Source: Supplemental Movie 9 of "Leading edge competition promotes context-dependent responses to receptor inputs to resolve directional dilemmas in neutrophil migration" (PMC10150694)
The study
The authors let human HL60 neutrophil-like cells follow an fMLF gradient through narrow microfluidic channels (6 µm wide, 3 µm high) with symmetric oval obstacles that divide the path into two equal branches. They use light to activate a receptor at chosen places on the cell and watch signalling.

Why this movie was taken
It is the "late stimulation" version of a test on the losing front. The cell expresses parapinopsin, a light-activated Gi-coupled receptor, and a red/far-red FRET sensor for Cdc42, a signalling protein of the cell front. The cell first moves without stimulation; 407 nm pulses, alternating with imaging, are set to start only once one front has withdrawn to the obstacle's apex, and are aimed at that previously retracting side. Magenta circles mark stimulation. Left: sensor fluorescence (grayscale); right: computed Cdc42 activity (FRET ratio, blue low to yellow high, 0.99-1.17). Channel walls and obstacle are not labelled. One frame every 3 s, 0-225 s. Scale bar 25 µm.

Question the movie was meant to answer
Does activating the receptor at that edge at this stage affect its behaviour, the cell's direction of movement or the distribution of Cdc42 activity?

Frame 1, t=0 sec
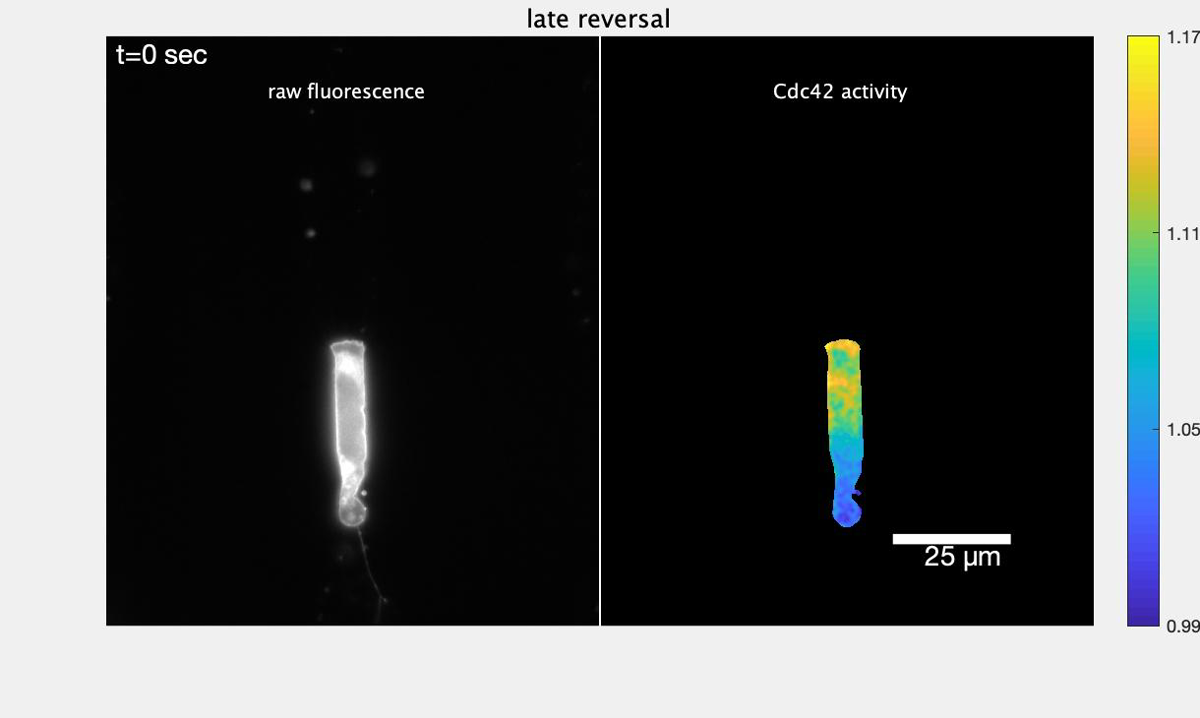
The neutrophil-like HL60 cell is polarised and has a single front, apparently not yet divided by the obstacle. Confinement in the narrow channel has moulded it into a plug nearly 40 µm long. Its leading edge is broad and slightly flared, perhaps because the channel starts to widen there, while its rear tapers into a rounded, knob-like uropod trailing a thin membrane tether, which suggests that it is travelling away from that tether.

The FRET sensor reports the matching chemistry: Cdc42 activity is highest at the leading edge, patchy but raised through the front half, and lowest in the uropod. In neutrophils generally, fMLF receptors signal through Gi to Cdc42 and Rac, which drive actin assembly at the front, while RhoA and myosin II contract the rear. Parapinopsin lets light switch on the same Gi pathway locally.

At the obstacle the cell should split its front between two equal branches, and the two fronts then compete until one retracts. The experiment asks whether Gi input to the losing front, given only after it has withdrawn to the apex, can still revive it, or whether the cell is by then committed. No stimulation mark is present, so this is the cell's unstimulated polarity.

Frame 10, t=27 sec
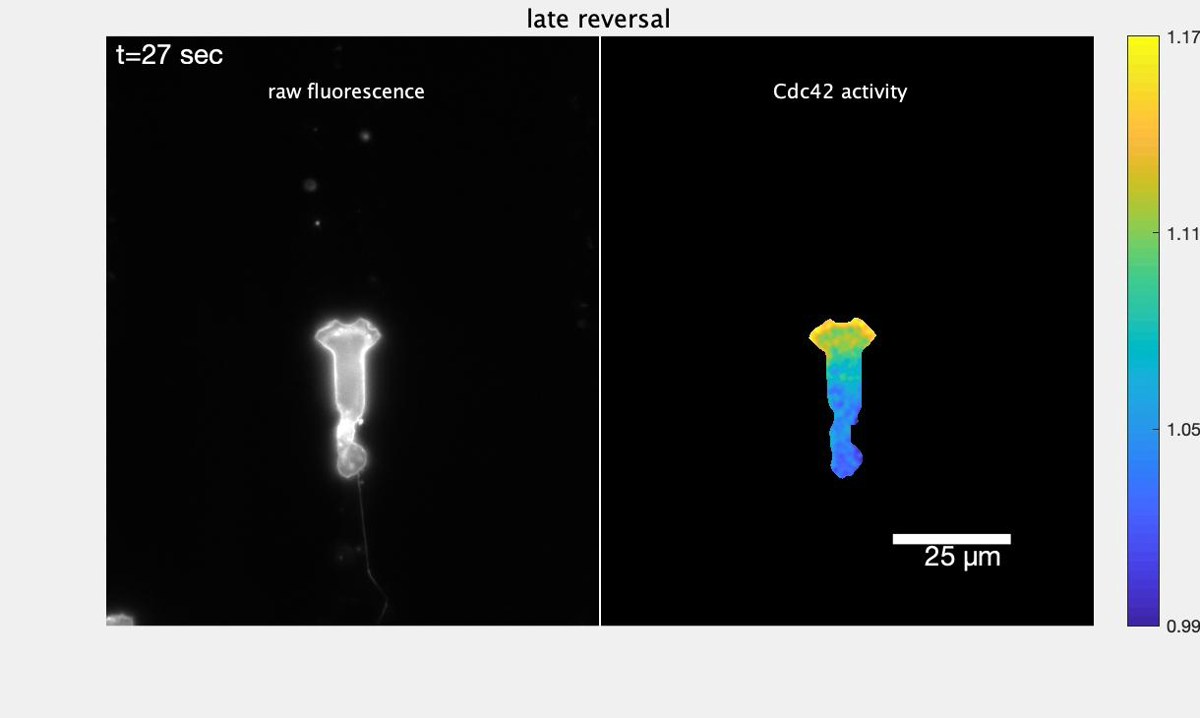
The cell is pushing its single front into the junction and spreading it sideways, starting to split it between the two branches. The leading edge roughly doubles in width, to about 14 µm. It flares slightly earlier on one side, then evens out, and by 27 s a shallow central notch separates two similar lobes. The notch is probably where the membrane meets the unlabelled obstacle.

Cdc42 activity becomes concentrated along this broadened edge, high in both lobes, while the mid-body falls to nearly uropod-like levels. Neither nascent front has a clear advantage. The steeper gradient may reflect front signals gathering at freshly protruding membrane, with myosin-driven contractility favoured behind, though RhoA and myosin are not imaged here.

The rear advances about 10 µm while the front gains only 4–5 µm forward, so the cell shortens and its contents probably feed the lateral spread. The uropod still trails its tether, confirming the direction of travel. No stimulation mark appears, so this splitting is the cell's own response.

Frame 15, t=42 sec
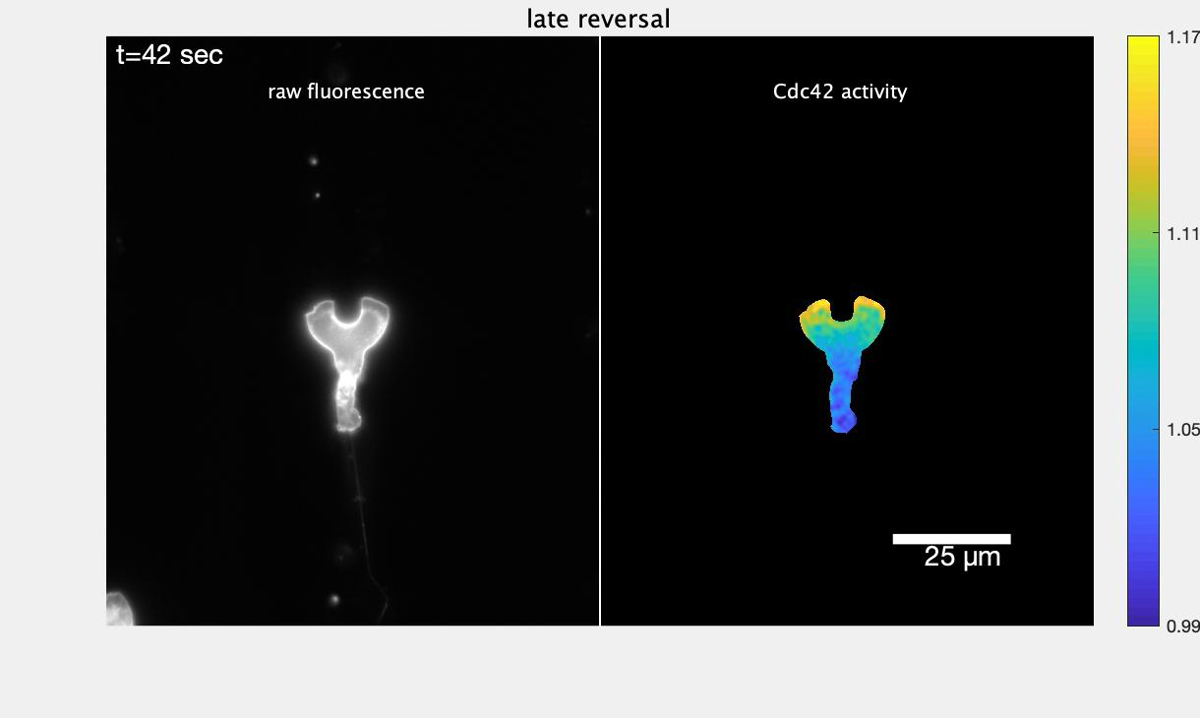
The cell has turned its single front into two separate, competing fronts, one in each branch. The membrane between them stays in place while both lobes advance about 5 µm past it, deepening the notch to roughly 5 µm. This supports the earlier reading that the obstacle blocks the edge there.

Cdc42 activity splits along with the shape: the continuous band at the leading edge becomes two caps at the lobe tips, while activity falls at the notch and in the junction behind it. The membrane at the notch had already stopped by 27 s, when Cdc42 was still raised there, and activity then declines until about 42 s. Blocked protrusion therefore seems to come before signal loss, as expected if active Cdc42 is kept up by feedback from membrane and actin that are free to advance, though the feedback itself is not imaged.

The rear again moves about twice as far as the front (about 10 µm), shortening the cell to about 29 µm, probably as rear contraction pushes cytoplasm into the arms. One lobe leads by less than 1 µm and both tips remain active, so there is no clear loser yet. No stimulation mark appears.

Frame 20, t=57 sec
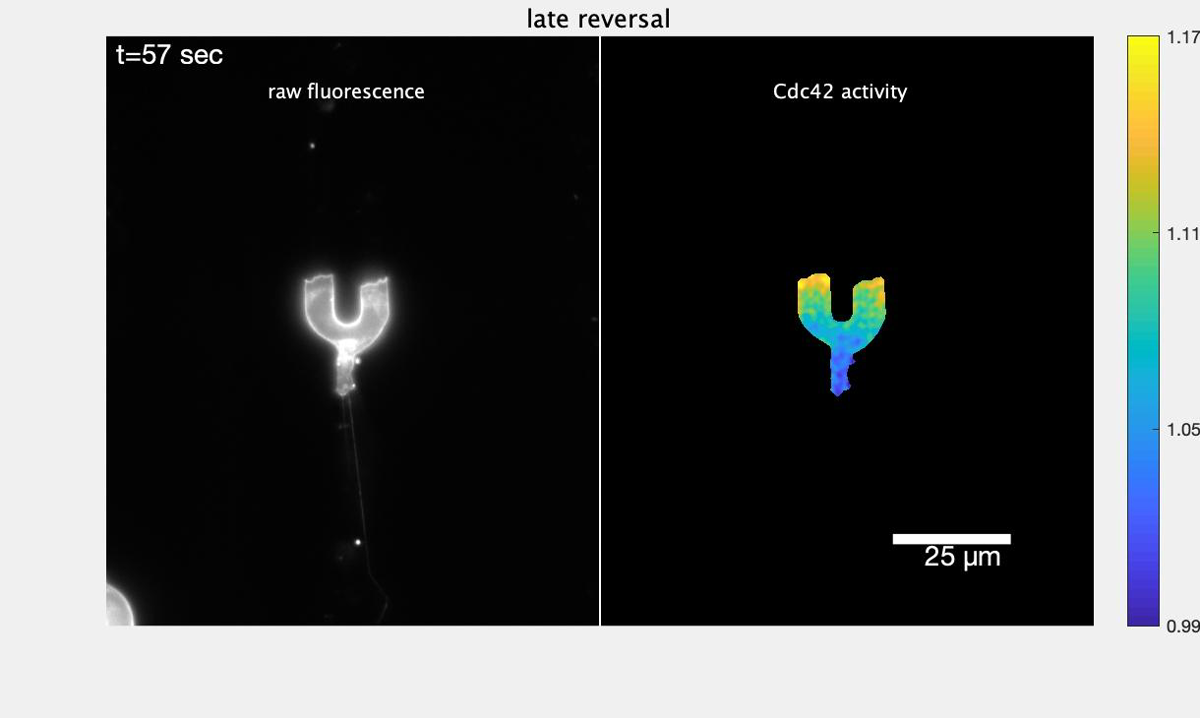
The cell is now extending two full arms along the sides of the obstacle, and their symmetry is starting to break. The arm that was slightly behind at 42 s gains about 5–6 µm and the other about 4 µm, so the lead switches at about 54 s, to roughly 1 µm in favour of the former. Both are still protruding, and neither has lost.

Cdc42 activity is nearly equal at the two tips until 48 s. From 51 s it is higher at the tip that then takes the lead, and the difference holds through 57 s. Smaller rises and dips run through both arms together, so they do not bear on the contest. The bias is modest and appears only a frame before the lead changes, so signal and protrusion cannot be firmly ordered. It may reflect competition for limited front components or for membrane tension, neither of which is measured here.

The rear advances about 8 µm, and the stalk behind the junction shortens to about 10 µm, probably as contraction drives cytoplasm into the arms. No stimulation mark appears, so the asymmetry is spontaneous.

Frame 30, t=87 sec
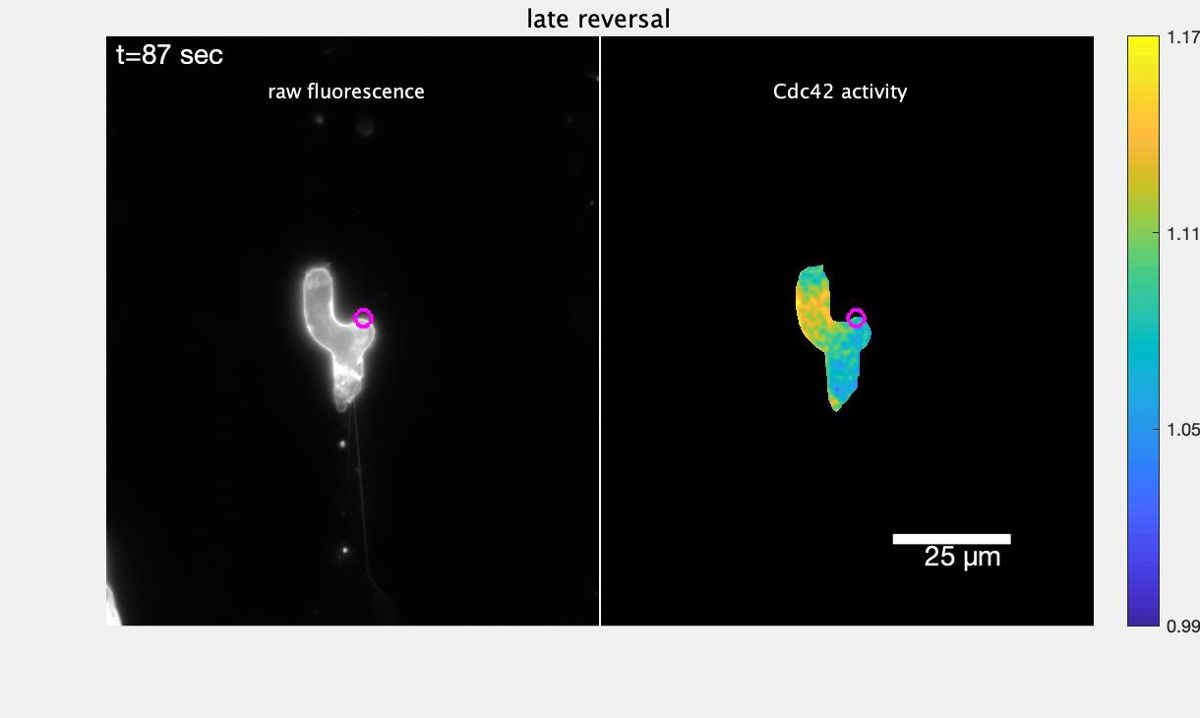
The cell chooses a branch on its own but loses much of its front–rear polarity while doing so. The arm that led at 57 s wins and the other collapses before light arrives. The losing tip stalls by 63 s with its Cdc42 activity already declining, then retracts about 9 µm, fastest from 66 to 78 s (roughly 0.5 µm/s), leaving a rounded stub at the apex. Its Cdc42 activity reaches mid-body levels as it withdraws, consistent with lost front signalling and probable local myosin contraction.

The winning tip gains about 3.5 µm by 69 s, then stalls and slips back about 2 µm by 87 s. Its Cdc42 activity remains high along the arm but drops at the tip. Meanwhile the rear swells and moves backward by nearly 5 µm, probably filled by cytoplasm displaced from the collapsing arm. Cdc42 activity rises through the whole rear, not only at its noisy outer edge, so the difference between winning arm and rear falls by nearly half. In other HL60 experiments, weakly polarised cells were the ones that receptor input could reorient, because a strong rear is refractory to it (PMC8595366).

The stimulation mark appears on the retracted edge at 84 s, with no renewed protrusion or clear Cdc42 rise there by 87 s. The winner's stall, the rear swelling and the rear's Cdc42 rise all began before then, so light did not start them.

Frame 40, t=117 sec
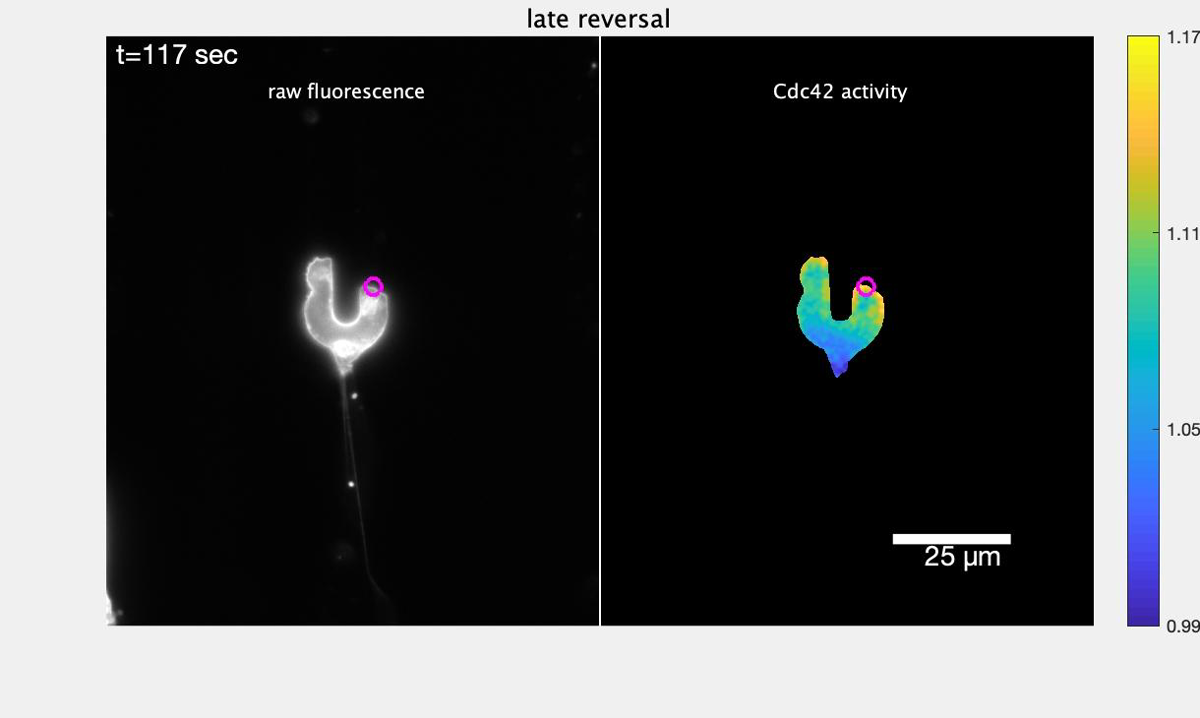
The cell rebuilds a front at the stimulated edge, so withdrawal to the apex has not made that edge unable to protrude. Cdc42 activity there rises sharply at 90 s, 6 s after light first appeared, and is front-like by 93 s. The stub then grows steadily into an arm, gaining about 6–7 µm by 117 s with high activity at its tip and outer flank. The timing fits receptor-driven Cdc42 activation, which peaks in under 20 s in HL60 cells given whole-cell parapinopsin pulses (PMC8595684), although one cell cannot exclude spontaneous regrowth. Activity also rises across the junction, but it was climbing there before the light and so is weaker evidence.

The winning arm has not been defeated. Its tip slips back another 3 µm or so by 96 s, with low Cdc42, then sends out a narrow, Cdc42-rich protrusion and regains about 5 µm. It still leads by roughly 6 µm, and both fronts now advance at similar rates.

The rear recovers its identity: Cdc42 activity falls back through it to uropod-like levels by about 111 s, and after 96 s the uropod moves forward about 7–8 µm, probably by contraction feeding both arms. Competition has reopened, but the cell has not changed branch.

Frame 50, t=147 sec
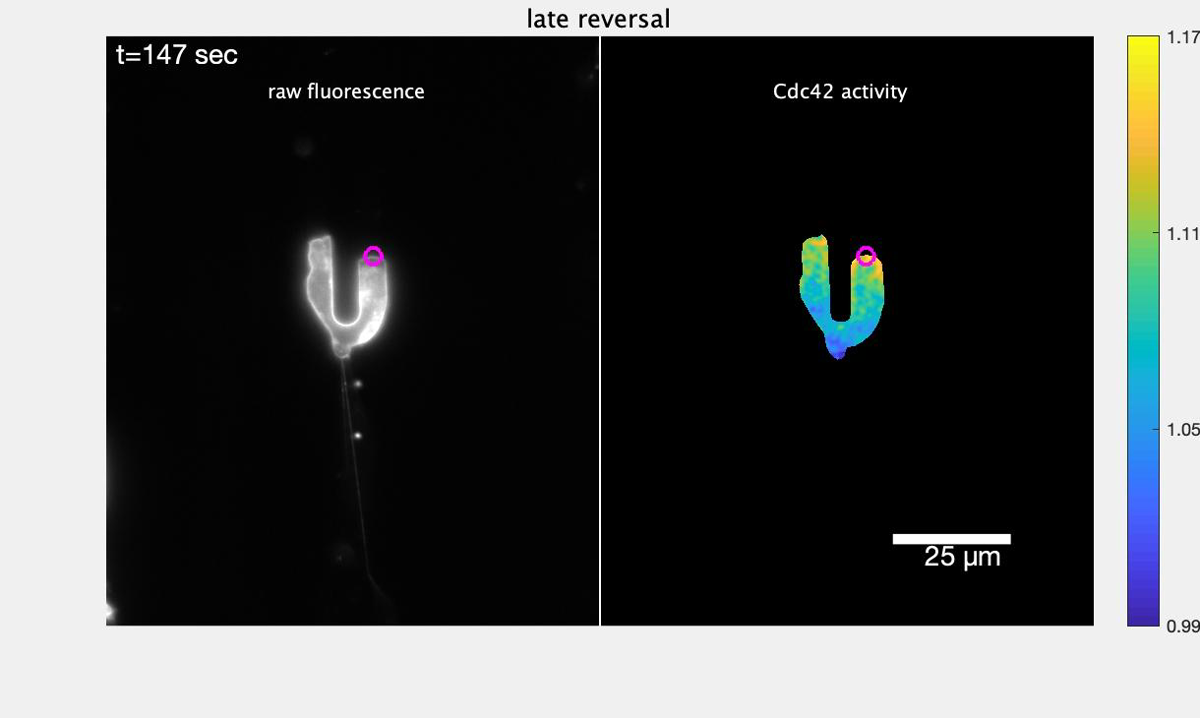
The cell now has two fronts nearly matched, and the balance is tipping toward the stimulated arm. Both arms lengthen at a similar pace until about 138 s, each gaining some 4–5 µm. The earlier winner then stalls and slips back slightly, while the stimulated arm, with the light following its tip, adds about 2 µm more. The lead shrinks from about 6 to 4 µm but has not reversed.

Both tips keep raised Cdc42 activity, slightly higher at the stimulated one throughout. Brief dips at 132 and 144 s affect both arms together, light or no light, so they do not mark a loss of signal in the rival alone. The rival therefore stalls while its tip still carries front-like Cdc42 activity. Gi input probably gives the stimulated front a modest edge rather than silencing the other.

Sensor fluorescence, brightest near the rear at 117 s, shifts into the base of the stimulated arm as the rival's base narrows, so cell contents are probably being redirected there. The low-Cdc42 uropod advances about 4 µm, likely by contraction feeding this flow.

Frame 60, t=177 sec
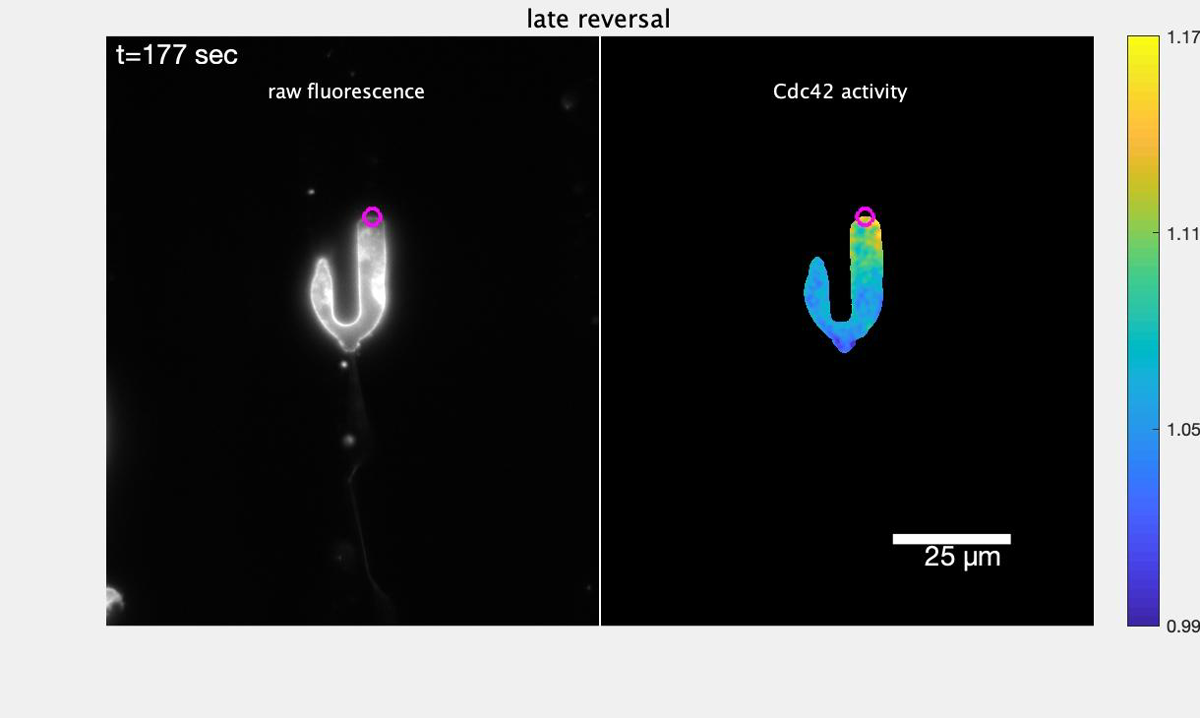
The stimulated arm has overtaken its rival, reversing the cell's first choice of branch. It advances steadily under the moving light, gaining about 8 µm, and passes the rival between 162 and 168 s. It now leads by roughly 8 µm.

The former winner makes a last attempt. Its tip narrows to a Cdc42-rich point and gains about 1 µm by 156 s. Its Cdc42 activity then falls before the arm collapses: it is already down at 162 s, with the tip barely displaced, and near mid-body levels along the whole arm by 168 s. The tip withdraws about 5 µm, reaching roughly 0.5 µm/s after 171 s, much like the first collapse. Signal loss therefore precedes fast withdrawal here, which probably reflects local contraction.

High Cdc42 activity remains only in the distal stimulated arm. Since light never targeted the rival, its loss suggests competition between fronts, though spontaneous failure remains possible. The rear moves little, so the retracting arm probably now supplies the growing one.

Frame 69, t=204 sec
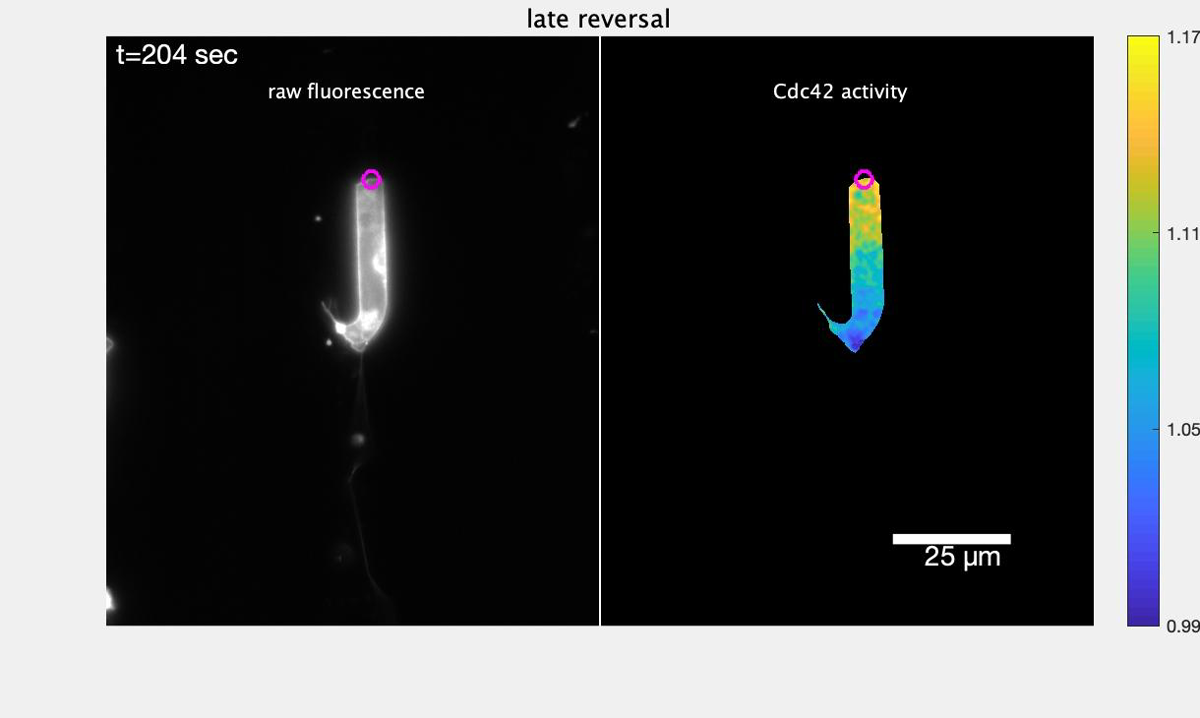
The cell now completes the reversal: the former winner is absorbed into the rear, leaving one front in the stimulated branch. The losing arm withdraws most abruptly between 186 and 192 s, its end moving about 7 µm (over 1 µm/s, faster than the first collapse). It shrinks to a stub trailing a thin membrane strand, much like the uropod tether, probably still attached to the channel wall. Its low Cdc42 activity and bright, compacted base suggest a contracted rear, though myosin is not imaged.

The stimulated front advances about 8 µm at a nearly constant 0.3 µm/s, without a marked surge during the rival's fastest withdrawal. Front assembly therefore probably sets its pace, while the collapsing arm supplies material; the rear apex barely moves.

High Cdc42 activity is confined to about the last 3 µm at 180–186 s, partly because the ratio dips in the rest of the cell too. The zone then lengthens to about 14 µm by 198 s and holds through 204 s, while the rear stays low. It grows as the arm itself lengthens and the rival shrinks. Loss of the competing front may free shared activators, but ongoing Gi stimulation could also cause this rise.

